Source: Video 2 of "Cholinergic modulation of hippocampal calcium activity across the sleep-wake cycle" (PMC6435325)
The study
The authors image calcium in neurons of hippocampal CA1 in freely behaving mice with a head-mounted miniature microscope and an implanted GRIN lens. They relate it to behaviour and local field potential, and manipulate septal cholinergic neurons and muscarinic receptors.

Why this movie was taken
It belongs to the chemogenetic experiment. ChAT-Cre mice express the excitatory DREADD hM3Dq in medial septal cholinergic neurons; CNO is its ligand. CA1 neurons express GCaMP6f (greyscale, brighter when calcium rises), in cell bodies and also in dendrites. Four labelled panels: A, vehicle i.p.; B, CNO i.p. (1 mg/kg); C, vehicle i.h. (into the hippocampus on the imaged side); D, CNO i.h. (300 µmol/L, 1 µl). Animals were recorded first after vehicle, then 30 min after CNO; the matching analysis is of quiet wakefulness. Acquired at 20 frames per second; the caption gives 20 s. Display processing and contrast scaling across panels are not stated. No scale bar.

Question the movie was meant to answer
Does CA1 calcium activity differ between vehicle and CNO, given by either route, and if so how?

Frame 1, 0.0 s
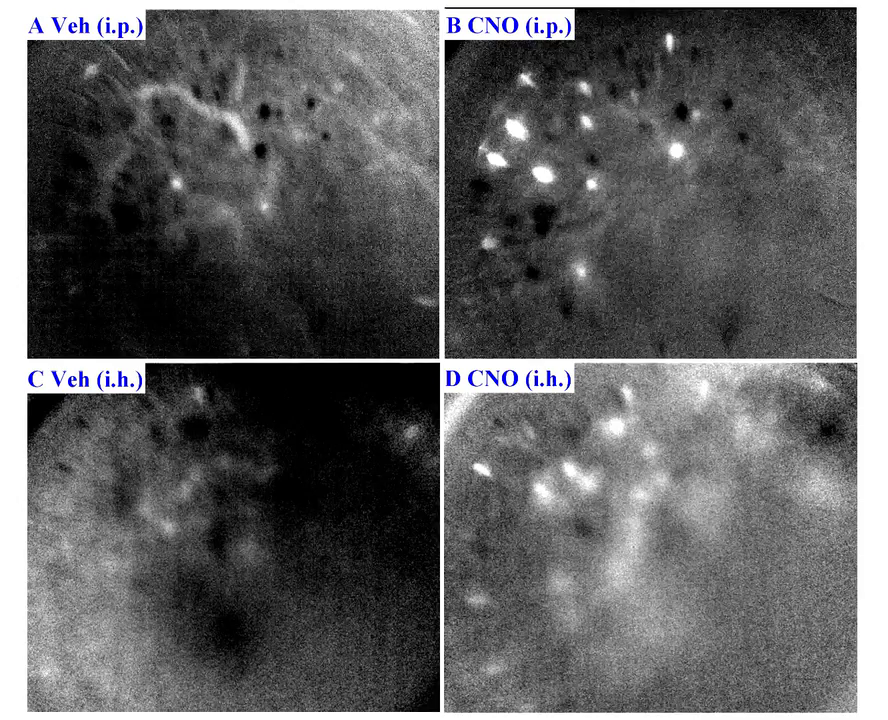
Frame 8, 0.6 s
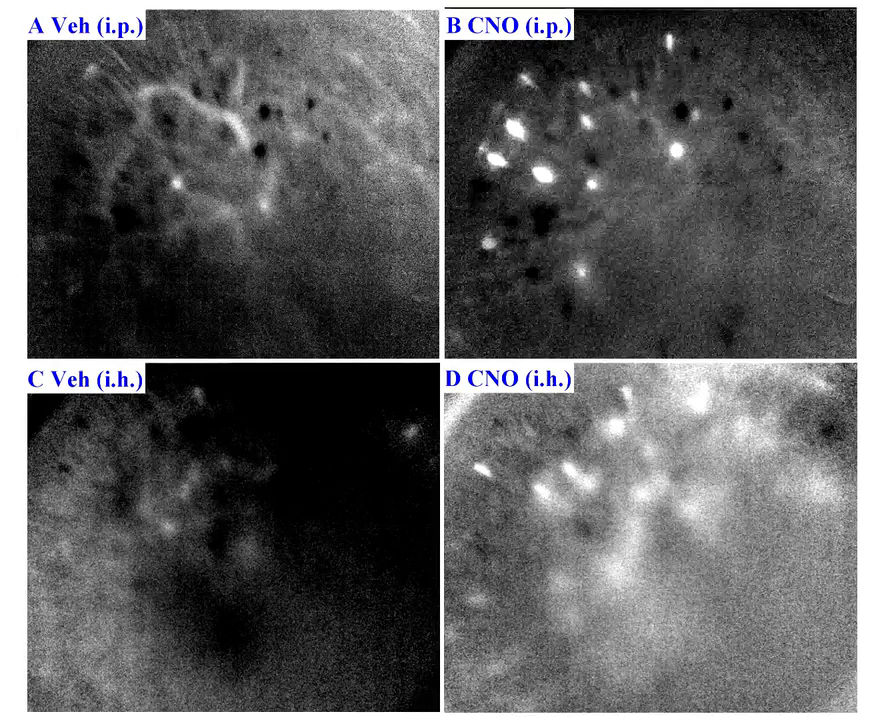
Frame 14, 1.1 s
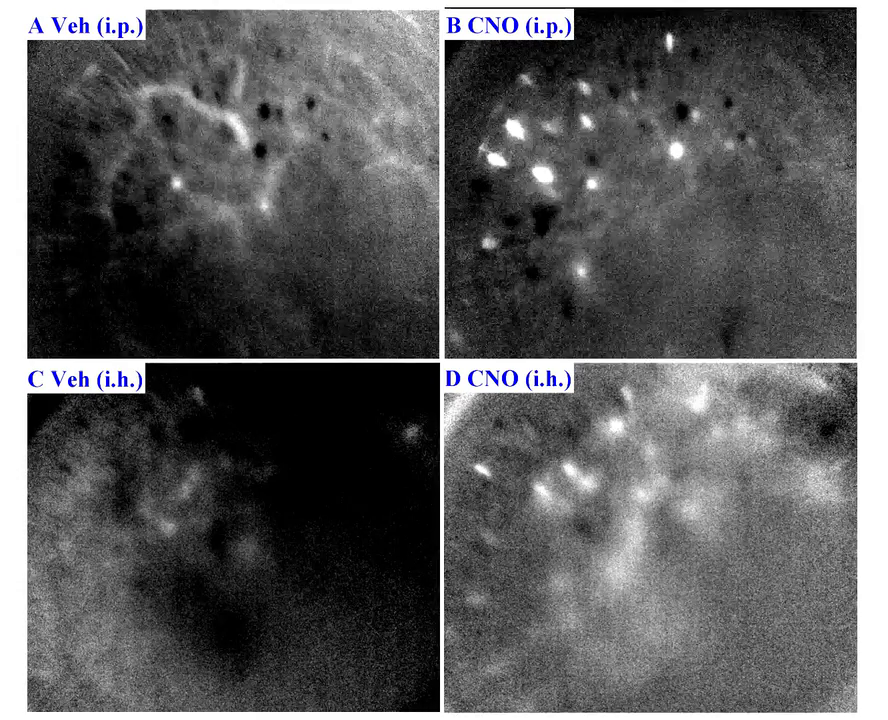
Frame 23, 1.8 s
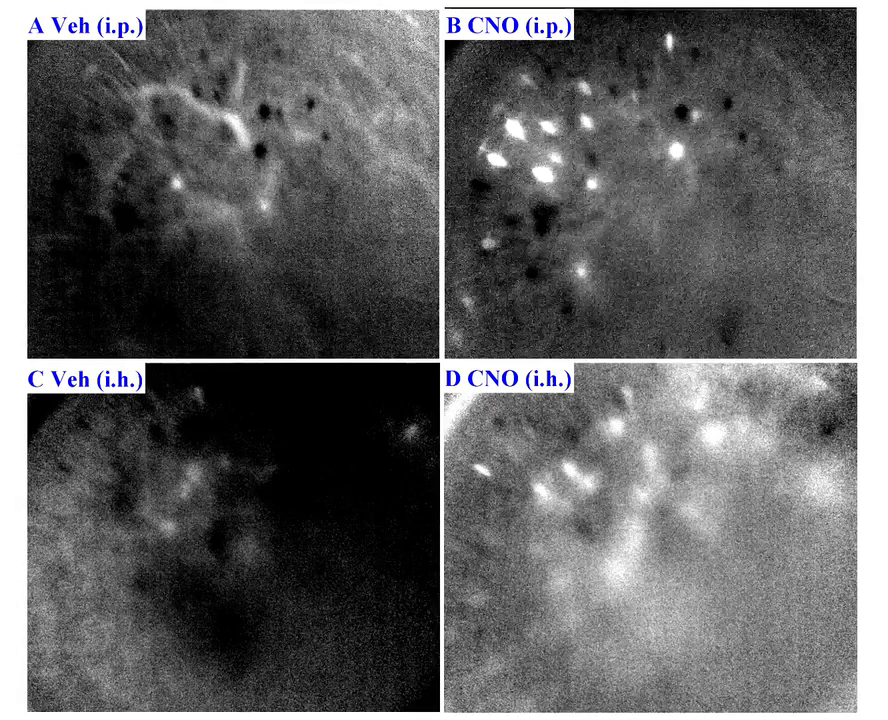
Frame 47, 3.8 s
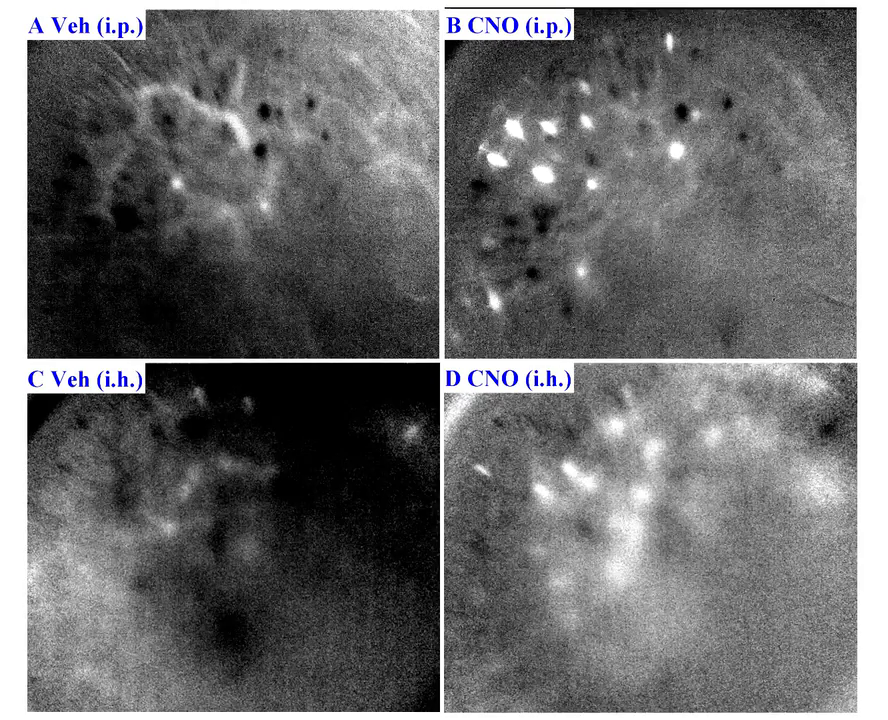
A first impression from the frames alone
One CA1 site is dark for all 20 s under vehicle and bright for all 20 s after CNO. Seen: by eye registration, the vehicle dark spot nearest the end of the process overlies the far-side soma that stays bright throughout CNO. A second dark spot just beside it stays dark in both panels, which serves as a local landmark. Within the CNO field, a lobe of another dark patch also turns into a bright soma between 4.3 and 5.5 s. Inference: a dark site can be a neuron below its own reference fluorescence. If the reference is a recording or session mean, the darkest sites would be cells that are very active at other times, so they would mark strong cells and not missing ones. The neuron would then switch between low and high calcium states over minutes, slower than a GCaMP6f transient. Alternatives are different cells at slightly different depths, or a vessel that happens to align.

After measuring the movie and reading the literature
Dark vehicle spot matches a CNO-bright cell
One black spot in the vehicle clip lies exactly where a neuron glows after CNO, probably because brightness is shown relative to an average that includes a time when that cell was active, but this movie cannot show how long the cell stays on or whether the drug caused it.

What cannot be tested comes first. There are no raw frames, full-session traces, stated F0 or vehicle-vehicle clip, so the cause of the contrast change, its duration and any effect of CNO on this cell remain open.

The observation holds for one site in one mouse. The i.p. panels share a field at zero shift. A spot at the end of the curved process is black in 81 of 81 distinct vehicle images, and a soma centred 0.8 px away is white in 81 of 81 CNO images; the spot beside it is black in both. Both states are clipped, so neither constancy nor size of change can be measured. Shifted panels give such a coincidence in 2.4% of cases.

The site has company, within limits. Of 16 strong CNO-bright sites, 10 are dark under vehicle (27% expected, P=0.005) and 2 are bright. Weak sites show no effect: 12 of 37, P=0.19. More vehicle-dark sites stay dark after CNO (11 of 30) than turn bright (6 of 30), and none of 27 CNO-dark sites is bright under vehicle. So dark spots in general are not shown to be cells, and the claim that they mark strong cells is untested for those dark in both.

Elsewhere, both i.h. pairs reverse in both directions. Video 3 is nearly a photographic negative: 49 of 55 vehicle-bright sites are dark under scopolamine, and darkness scales with brightness. There the bright side is vehicle, so CNO is not needed. Video 1, without drug, is mixed: 9 of 29 RUN-dark sites are bright in REST, yet the reverse test fails. The Video 3 i.p. pair is uninformative.

The likeliest reading is a dF/F display against an average that includes times when the cell was active. The authors used Mosaic dF/F without giving F0; PMC4221229, a similar vehicle-then-drug study, used the mean of all frames. This is inference. Such a display would exaggerate panel differences to the eye; it does not by itself undermine the event-rate analysis.

A slow, minutes-long switch is not supported. Two clips far apart cannot separate a lasting state from a few slow events, and the paper's i.p. average event is still raised after more than 20 s. A dark lobe that turns bright within about 4 s of the CNO clip, dips and recovers shows that a site can change contrast quickly.

A focus change is not excluded: one bright landmark moved 1.6 px and changed sharpness. What remains biologically, more active cells after CNO, is already in Fig 3.

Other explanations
Raw-like contrast, a resting soma darker than neuropil: about 8%. It predicts dark sites turning bright; the graded near-negative in Video 3 fits it poorly, but that is another animal or session.
Different cell after a focus change: about 7%. Edge sharpness is similar at two dark landmarks (0.195/0.221, 0.191/0.178) but rises from 0.155 to 0.219 at one bright one, which also moves 1.6 px.
Vessel or debris aligned by chance: about 5%. Chance coincidence 2.4%, but three nearby spots dark in both panels could be vessels.
Within the best explanation, slow baseline change (indicator, damage, bleaching) instead of spiking calcium: about 20%, not excludable in a clipped spot.
CNO versus elapsed time or state: not separable.

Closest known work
Nearest: PMC4221229 (opened): miniscope CA1, vehicle then drug, F0 = projected mean of all frames. Same design and a processing step that would make quiet times of active cells negative; different drug and indicator; dark cells not discussed in the passages read.
PMC6435325 (source, opened): same recordings, CNO raises event rate.
PMC7072216 (opened): carbachol gave persistent firing in 28 of 35 mouse CA1 cells in slice, some >30 s; not in vivo calcium.
PMC9723144 (opened): same processing wording, no F0 found.
PMC9205633 (opened): subtracts a minimum projection instead.
Left as new: only that the dark sites in these published clips often coincide with strong cells of the paired clip, a display consequence.

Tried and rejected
Target dynamics: clipped at both ends; thresholded area in B shows no trend.
My earlier wording that landmarks agree within 0.3 px, and that black spots are generally cells: withdrawn.
Reversal as a rule for the whole i.p. field: rejected at low thresholds and in the B-dark to A-bright direction.
An earlier site count (11 of 19 darker than -0.8 local SD, null 14%; mean contrast P=0.007) used random null positions; I rely on the stricter whole-pattern shift test.
Video 1 REST, SWS and REM and Video 3 B as dark panels: too black.
Searches found no paper naming dark cells from mean-referenced dF/F; titles and abstracts only.

